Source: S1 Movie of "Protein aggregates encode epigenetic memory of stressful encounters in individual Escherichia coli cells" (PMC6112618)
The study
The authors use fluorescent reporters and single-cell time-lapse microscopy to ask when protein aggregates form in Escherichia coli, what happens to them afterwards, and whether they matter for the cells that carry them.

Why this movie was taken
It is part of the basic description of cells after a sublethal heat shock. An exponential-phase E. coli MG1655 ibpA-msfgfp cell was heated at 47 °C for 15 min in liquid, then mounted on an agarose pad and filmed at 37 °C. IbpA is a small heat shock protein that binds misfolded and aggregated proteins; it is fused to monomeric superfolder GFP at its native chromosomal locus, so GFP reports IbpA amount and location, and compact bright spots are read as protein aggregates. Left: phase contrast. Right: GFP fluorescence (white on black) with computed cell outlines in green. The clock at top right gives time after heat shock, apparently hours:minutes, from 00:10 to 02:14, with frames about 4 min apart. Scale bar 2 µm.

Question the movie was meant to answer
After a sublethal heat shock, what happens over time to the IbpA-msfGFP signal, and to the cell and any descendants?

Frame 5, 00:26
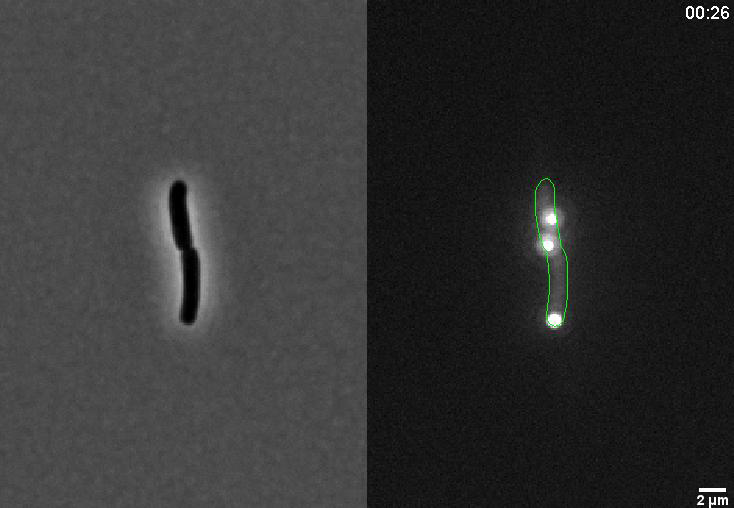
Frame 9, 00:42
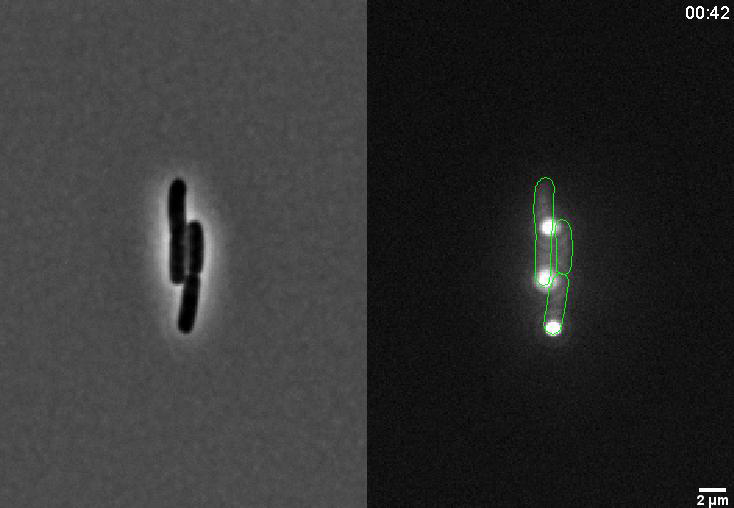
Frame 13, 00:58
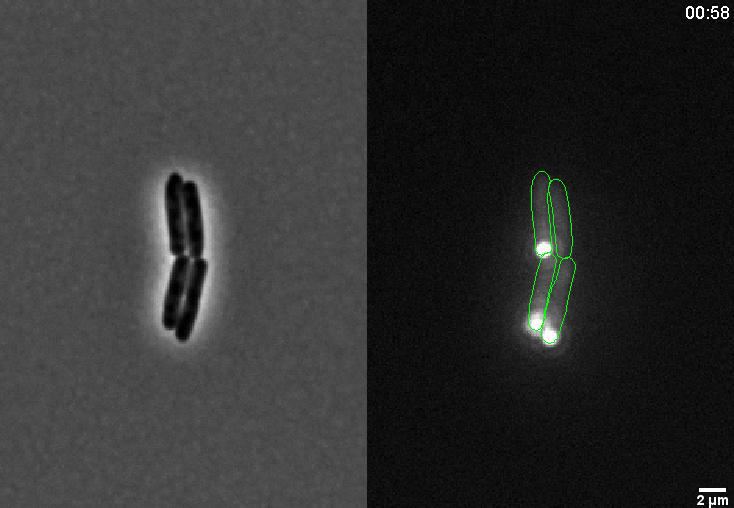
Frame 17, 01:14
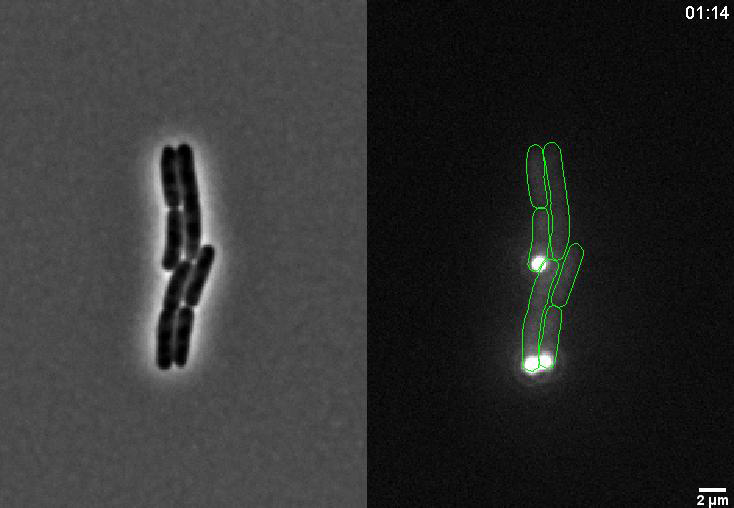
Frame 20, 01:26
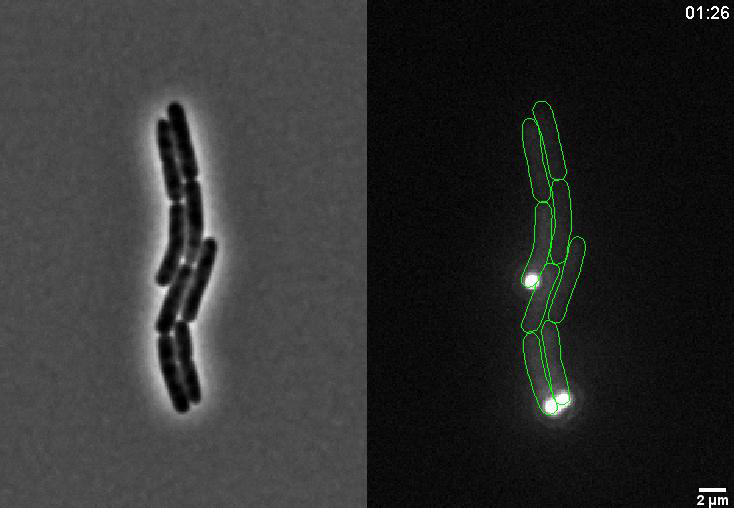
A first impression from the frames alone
Diffuse IbpA forms a graded memory of how recently a cell parted from an aggregate. Seen: cytoplasmic IbpA-msfGFP is brighter in carriers, also visible in newly born clean sisters such as the sister of the isolated carrier at 02:02 to 02:10, and almost gone in the branch clean since 00:42. That sister has its own envelope and most of its body lies several µm from the focus, so glare is an unlikely full explanation. Known: IbpA has been reported to repress its own translation, with aggregates relieving this by titrating IbpA. Inference: a persistent aggregate could keep IbpA production on in its carrier, giving each new clean daughter a temporary endowment that growth then dilutes. Slow release of IbpA from the focus is the main rival.

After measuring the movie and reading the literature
Aggregate-carrying bacteria leave fading chaperone in clean daughters
Bacteria carrying a heat-made protein clump, and the clump-free daughters they have just budded off by division, tend to hold more diffuse chaperone than longer-clean relatives; the source paper already reports this and attributes it to the clump slowly dissolving.

Three limits come first. This movie cannot tell release of IbpA from new synthesis. In this colony kinship and position are confounded. And before about 01:00 the foci swamp the small colony, so the claimed start at frame 5 cannot be tested.

What is seen is a graded diffuse signal. At 02:06 the isolated carrier reads 40 above background, its newborn sister 30, and six cells clean since about 00:40 read 11-17. Halo accounts for about 3 of the sister's 30. At 01:50 the more recently parted of two clean cells is the brighter in 46 of 57 pairs from 12 cells (Spearman -0.71). But distance from a focus predicts equally well (-0.73), and each keeps a partial correlation near -0.6. Earlier frames are weaker: 13 of 19 pairs at 01:34 and 3 of 5 at 01:18. After glare correction carriers beat every clean cell in 6 of 9 comparisons, not all.

The best separation of kinship from position is in S3, with a different aggregating protein. A cell lying beside the carrier, separate for at least 11 frames, reads 4.6, while the sister that has just parted reads 13 and the carrier 17. That is one neighbour in one colony. S2 shows the IbpA gradient again, though its sister exceeds its carrier in one frame once halo is removed.

Through time, 2 of 3 carriers roughly hold their corrected level from 01:18 to 01:50 and one loses a third; 2 of 4 clean lineages clearly fade, one slightly, one not. A source in the carrier and dilution in clean cells fit most of this but are inferred.

The paper already reports the gradient for IbpA, diminishing in the closest relatives, and attributes it to gradual disaggregation. Fig 3C-D appears to be this colony. Its ibpA reporter is not raised in bearers, and that reporter contains the ibpA 5'-UTR, so it is close to the result the first reader named as refuting. S3 Fig shows a similar bright carrier chain when IbpA-msfGFP comes from an arabinose promoter, and the synthetic aggregate does so with production halted. By eye, S5 Fig speaks against generality: after H2O2 the carrier end is not brighter.

The first reader's translational feedback is real biology but unneeded here. It is not fully excluded, since mCherry is stable and the plasmid multicopy. Slow release with dilution is the best account, about 0.8. Nothing shows the inherited diffuse pool works as memory: survival gains sit in the brightest cells, mostly bearers. This is a sound but already published observation.

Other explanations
1. Aggregate-driven IbpA translation (first reader's cause): about 0.07 as a substantial contributor. For: IbpA represses translation via the ibpA 5'-UTR and aggregating clients relieve it. Against: 5'-UTR-containing reporter not raised in carriers; gradient for a non-IbpA protein and for arabinose-driven IbpA-msfGFP. Open: mCherry is long-lived, pSG1 is multicopy, native ibpA remains, and the 5'-UTR of the arabinose construct was not checked.
2. Glare and colony crowding: about 0.08 as the main cause in S1, where distance predicts as well as age. Against: isolated sister has about 3 of 29.8 units of halo; S3 neighbour is dim beside the focus.
3. Transcriptional induction in carriers: about 0.02; reporter argues against.
4. Unequal sharing or slower dilution: about 0.03; bearers grow only 3.97% slower, explained by age.

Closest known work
Nearest: PMC6112618, the source (opened): same gradient, same kinship reading, transcription tested and disaggregation preferred. What is left as new is only a cytoplasm-only measure against time since parting (12 cells, one frame) and the untested translational idea.
PMC10474464 (opened): IbpA represses ibpA translation through the 5'-UTR and aggregates relieve it; bulk and cell-free assays, no lineages.
PMC10359894 and PMC7010813: abstract openings only, general parallels, not opened.

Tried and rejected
Automatic segmentation fragmented cells; hand-placed axes used. Age as sole predictor rejected: distance does as well in S1. My earlier wording that carriers hold their level while clean cells fall was too broad: 2 of 3 carriers and 2 of 4 clean lineages. The fitted 44 min halving is not used: no baseline term, confounded by distance. Focus mass balance rejected because foci saturate. Some upper-left cells of frame 30 may be swapped between lineages; frame 26 carries the statistics. Frame 33 dropped as identical to 32.

